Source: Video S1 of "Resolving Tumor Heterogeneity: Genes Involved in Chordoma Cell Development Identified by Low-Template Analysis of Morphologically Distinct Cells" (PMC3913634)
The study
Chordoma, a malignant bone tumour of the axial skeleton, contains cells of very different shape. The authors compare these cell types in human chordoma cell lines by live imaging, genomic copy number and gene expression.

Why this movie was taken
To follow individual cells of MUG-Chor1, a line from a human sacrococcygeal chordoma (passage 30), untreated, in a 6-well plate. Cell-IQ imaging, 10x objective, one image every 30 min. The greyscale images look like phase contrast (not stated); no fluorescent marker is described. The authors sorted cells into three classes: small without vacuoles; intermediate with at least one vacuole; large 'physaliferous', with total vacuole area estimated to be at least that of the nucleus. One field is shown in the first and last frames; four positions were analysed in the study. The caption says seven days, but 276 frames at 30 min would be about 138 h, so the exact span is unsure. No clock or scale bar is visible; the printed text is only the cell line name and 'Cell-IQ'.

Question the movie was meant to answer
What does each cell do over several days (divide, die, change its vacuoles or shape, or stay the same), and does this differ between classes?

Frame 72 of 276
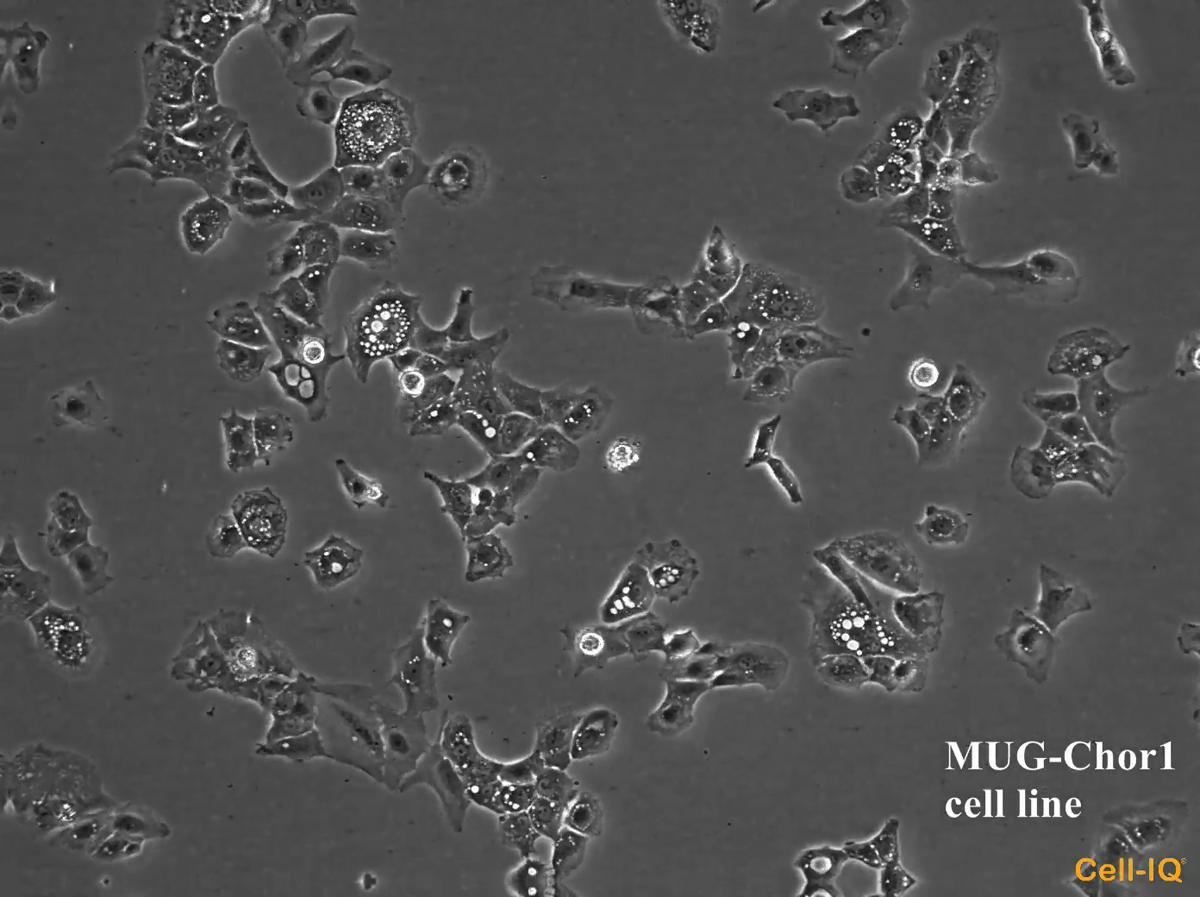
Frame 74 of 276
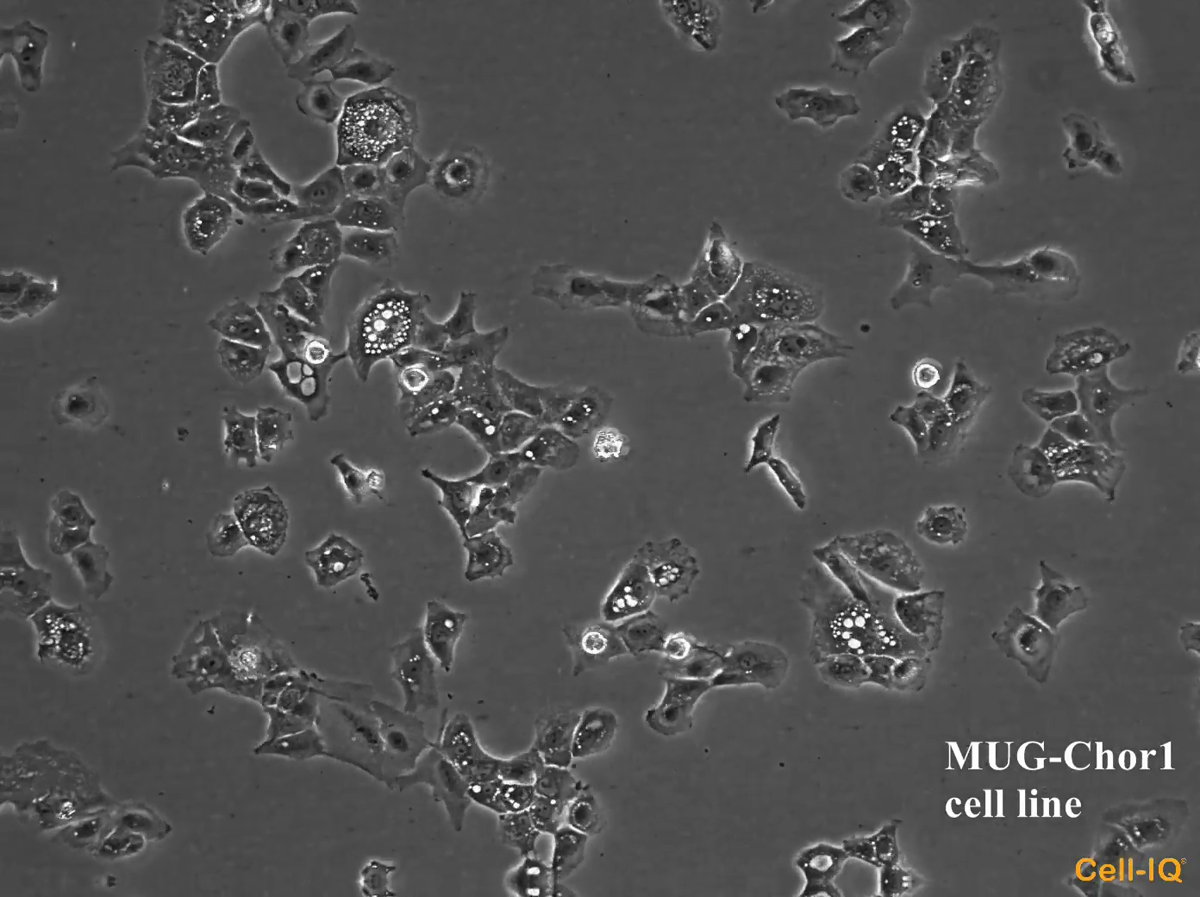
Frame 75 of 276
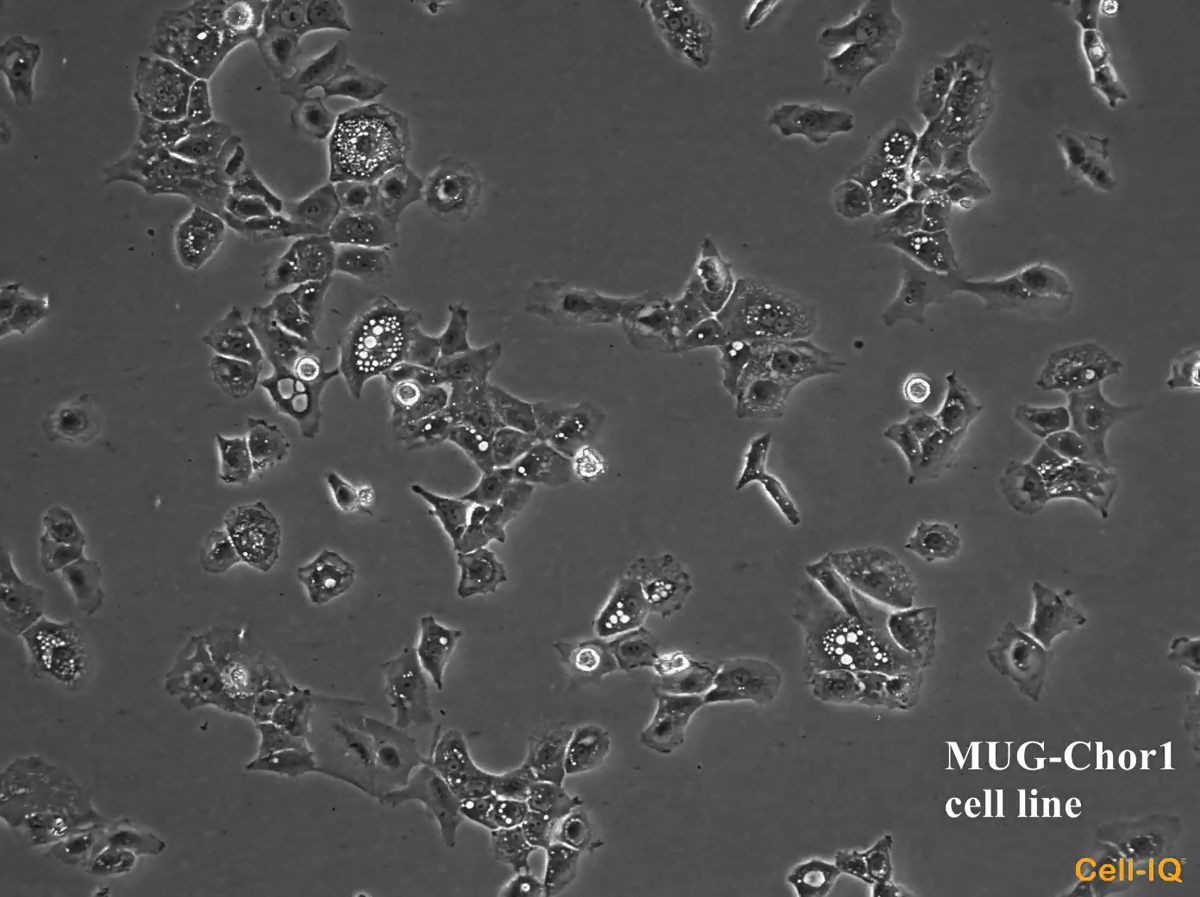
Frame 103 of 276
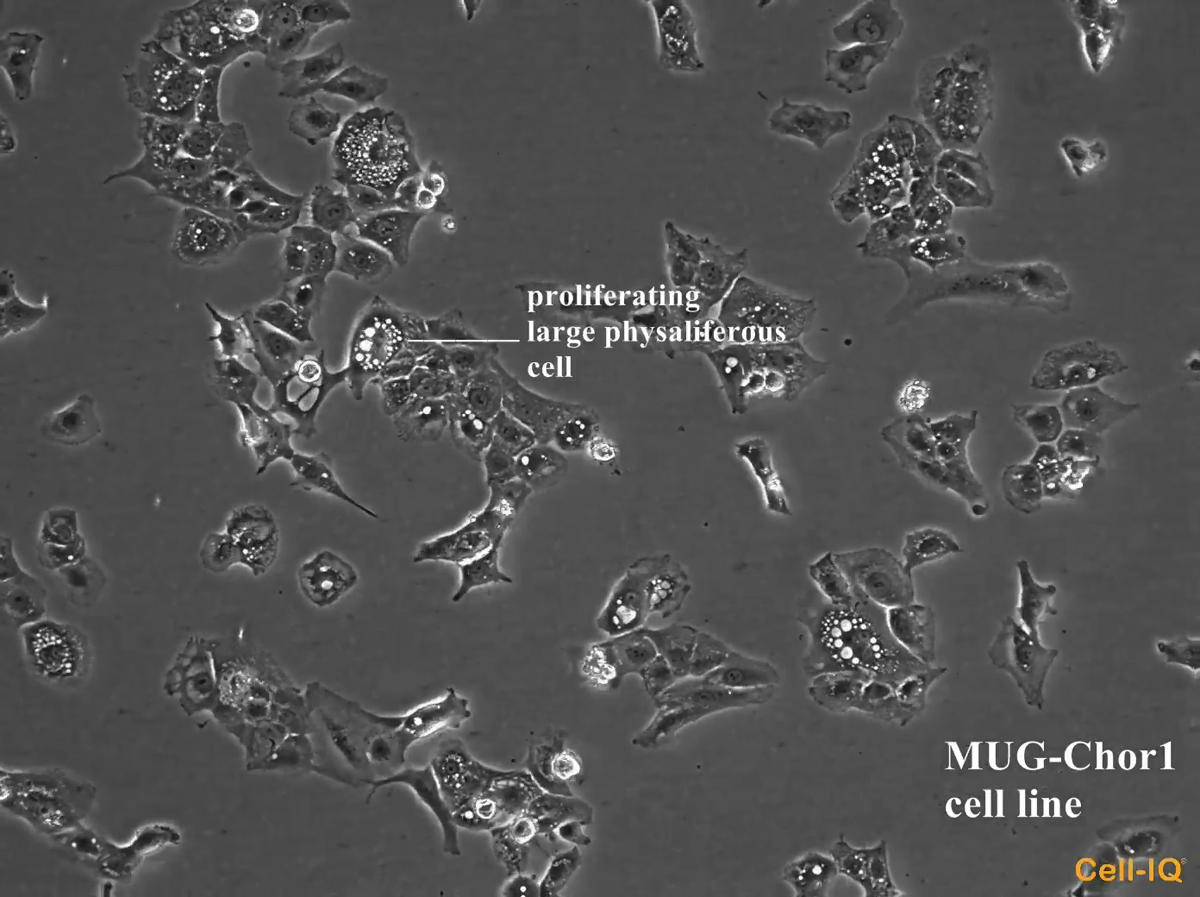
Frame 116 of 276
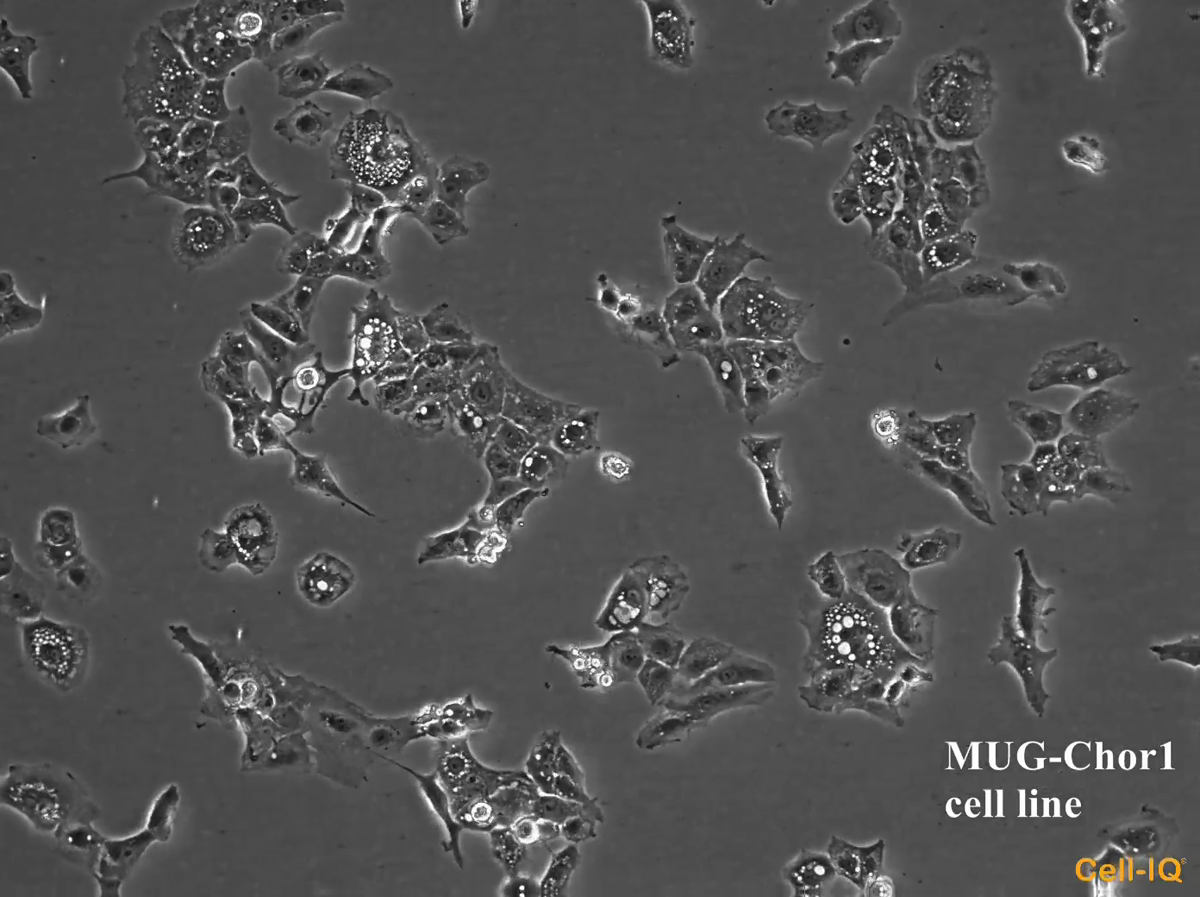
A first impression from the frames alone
The 'signet ring' space may be a cell-in-cell or shared lumen, not only a swollen vacuole. Seen: a ball settles beside the swelling compartments (about 56) and stays within or against the host outline for tens of hours. It becomes two unequal bodies (146-150), then appears stacked in line with pale compartments, one holding a small dark body (158-173). Its remnant fades (about 189), leaving an elongated pale space with a dark speck (197-236), later irregular and lobed beside another ball (244-276). Inference: entosis-like enclosure and degradation, or a lumen between several cells. Signet-ring morphology might then partly record cell engulfment. The two main compartments were already swelling before the ball arrived, so a true vacuole may be the starting point.

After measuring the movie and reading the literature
Round cell beside an already swelling vacuole
In one chordoma cell, vacuoles were present and swelling about a day before a round cell settled on or in it; whether that round cell was ever enclosed, and whether the debris later seen outside was its remains, cannot be told from this movie.

Some tests this question needs cannot be run: phase contrast gives no height, there is no membrane or DNA marker, and there is one labelled signet-ring cell in one field. Two that could be run did not help: a brightness test for a landing corpse was inconclusive, and no ball-free cell with large pale compartments was found for comparison.

The first reader asked whether a signet-ring space might record cell engulfment, because a round cell lodges against the labelled host. In that host, 1 of 1, the space starts as the host's own vacuoles. They are present at frame 1, carry the authors' label by frame 8, and the lower one grows from 64 to 166 px² by frame 48. The ball is then still a migrating cell that rounds up at 46-50 and meets the compartments at about 76-84. Growth is somewhat faster afterwards, 1.96 against 1.52 px² per frame, so an added influence of the ball is not ruled out.

The ball stays round until frame 145, about 48 h. A pale crescent partly round it at 92-145 allows a pocket.

Two parts of the reported sequence change. The step from one body to two falls on a break: between 145 and 146 the field jumps and correlation falls to 0.375, like 10-12 ordinary frames. And the ball is not seen to fade inside. It flattens, turns granular at 185-192, and a bright body lies outside the pale outline at 193-196, gone at 197. Shedding of the dead cell is my reading; a passing corpse remains possible. The pale space persists, 927 then 972 px².

The paper's caption attributes signet-ring cells to vacuole fusion, and Figure 2 shows the same two-compartment shape. I confirm swelling of existing vacuoles but saw no fusion: the smallest vacuole shrinks away at 47-52, and the later loss of the right compartment runs into the splice.

Nine persistent compartments in about four other cells had no ball within 50 px, so vacuoles do not need one; those were small and bright, so this says nothing about the large pale form.

Best account: the host's own vacuoles, with a neighbour on or indenting it, later shed, about 60%. A temporary pocket with release, as entotic cells are described to do elsewhere, or a space shared between cells, stays open. Optical sections with a membrane dye and an outside tracer would decide. Interest is low.

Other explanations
1. Partial or complete enclosure in a host pocket, then release of the dead cell (about 20%). For: crescent and rim; faster growth after 50; upper space enlarging after 156; space occupying the ball's former place afterwards. Against: vacuoles came first; no engulfment step seen.
2. Lumen or gap between several cells, perhaps open to the medium (about 12%). For: enclosed gaps have the same grey level (240-276 px², mean about 150, against compartment 290 px², mean 145, at 104-110); several cells border the space by 198-276. Against: at 1-47 the vacuoles are round and within one dark cell body.
3. Entosis with digestion of the inner cell (about 8%). Against: a remnant-like body appears outside and leaves. This weighs less if that body was a passing corpse; brightness neither shows nor excludes a landing, and the 190-192 rise would fit one.
Ball itself: prolonged mitosis with failed cytokinesis fits 48 h rounding, two bodies, one body, respreading and death; untested, as the two-body change falls in the splice and there is no DNA marker.

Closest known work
Nearest: PMC3913634 (opened), the same movie, which already attributes signet-ring cells to their vacuoles. Left as new: only the unreported splice at 145-146 and the description of one neighbouring round cell; no new mechanism.
PMC7563411 (opened, passages): entotic figures have a crescent host nucleus and a large vacuole; inner cells can divide or leave later. Closest to rival 1; differs in pancreatic and breast lines and in optical sections.
PMC5505699 (opened, passages): mitosis-linked entosis in adherent epithelial cells; inner cells mostly die inside, enclosure shown by confocal/CLEM. Enclosure is not shown here.
PMC5593684 (opened, passages): notochord vacuoles are lysosome-related; analogy only.
PMC8534218 (opened; no match for the words sought). PMC10907354 and PMC6901391: search results only. Two searches pairing chordoma with cell-in-cell terms gave no chordoma case; open-access titles and abstracts only, so not proof of absence.

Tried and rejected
- Ball motion as a test for trapping: median step 1.5 px (50-80), 1.16 (80-112), 1.20 (112-145), against 0.89 and 0.95 for two other balls. Not decisive; the drop after 80 is compatible with trapping or simple contact.
- Grey level to separate vacuole from gap: overlapping.
- Brightness step to detect a corpse landing at 185: inconclusive.
- Vacuole fusion: looked for at 46-65 frame by frame; the small vacuole shrank without a visible merger.
- Ball-free control for large pale compartments: none found among about 4 other cells.
- Area after 225: merges with the second ball.
- Early dark specks as foreign cell matter: transient, a dark particle is outside the host at 110-115; lasting one begins at the wall.

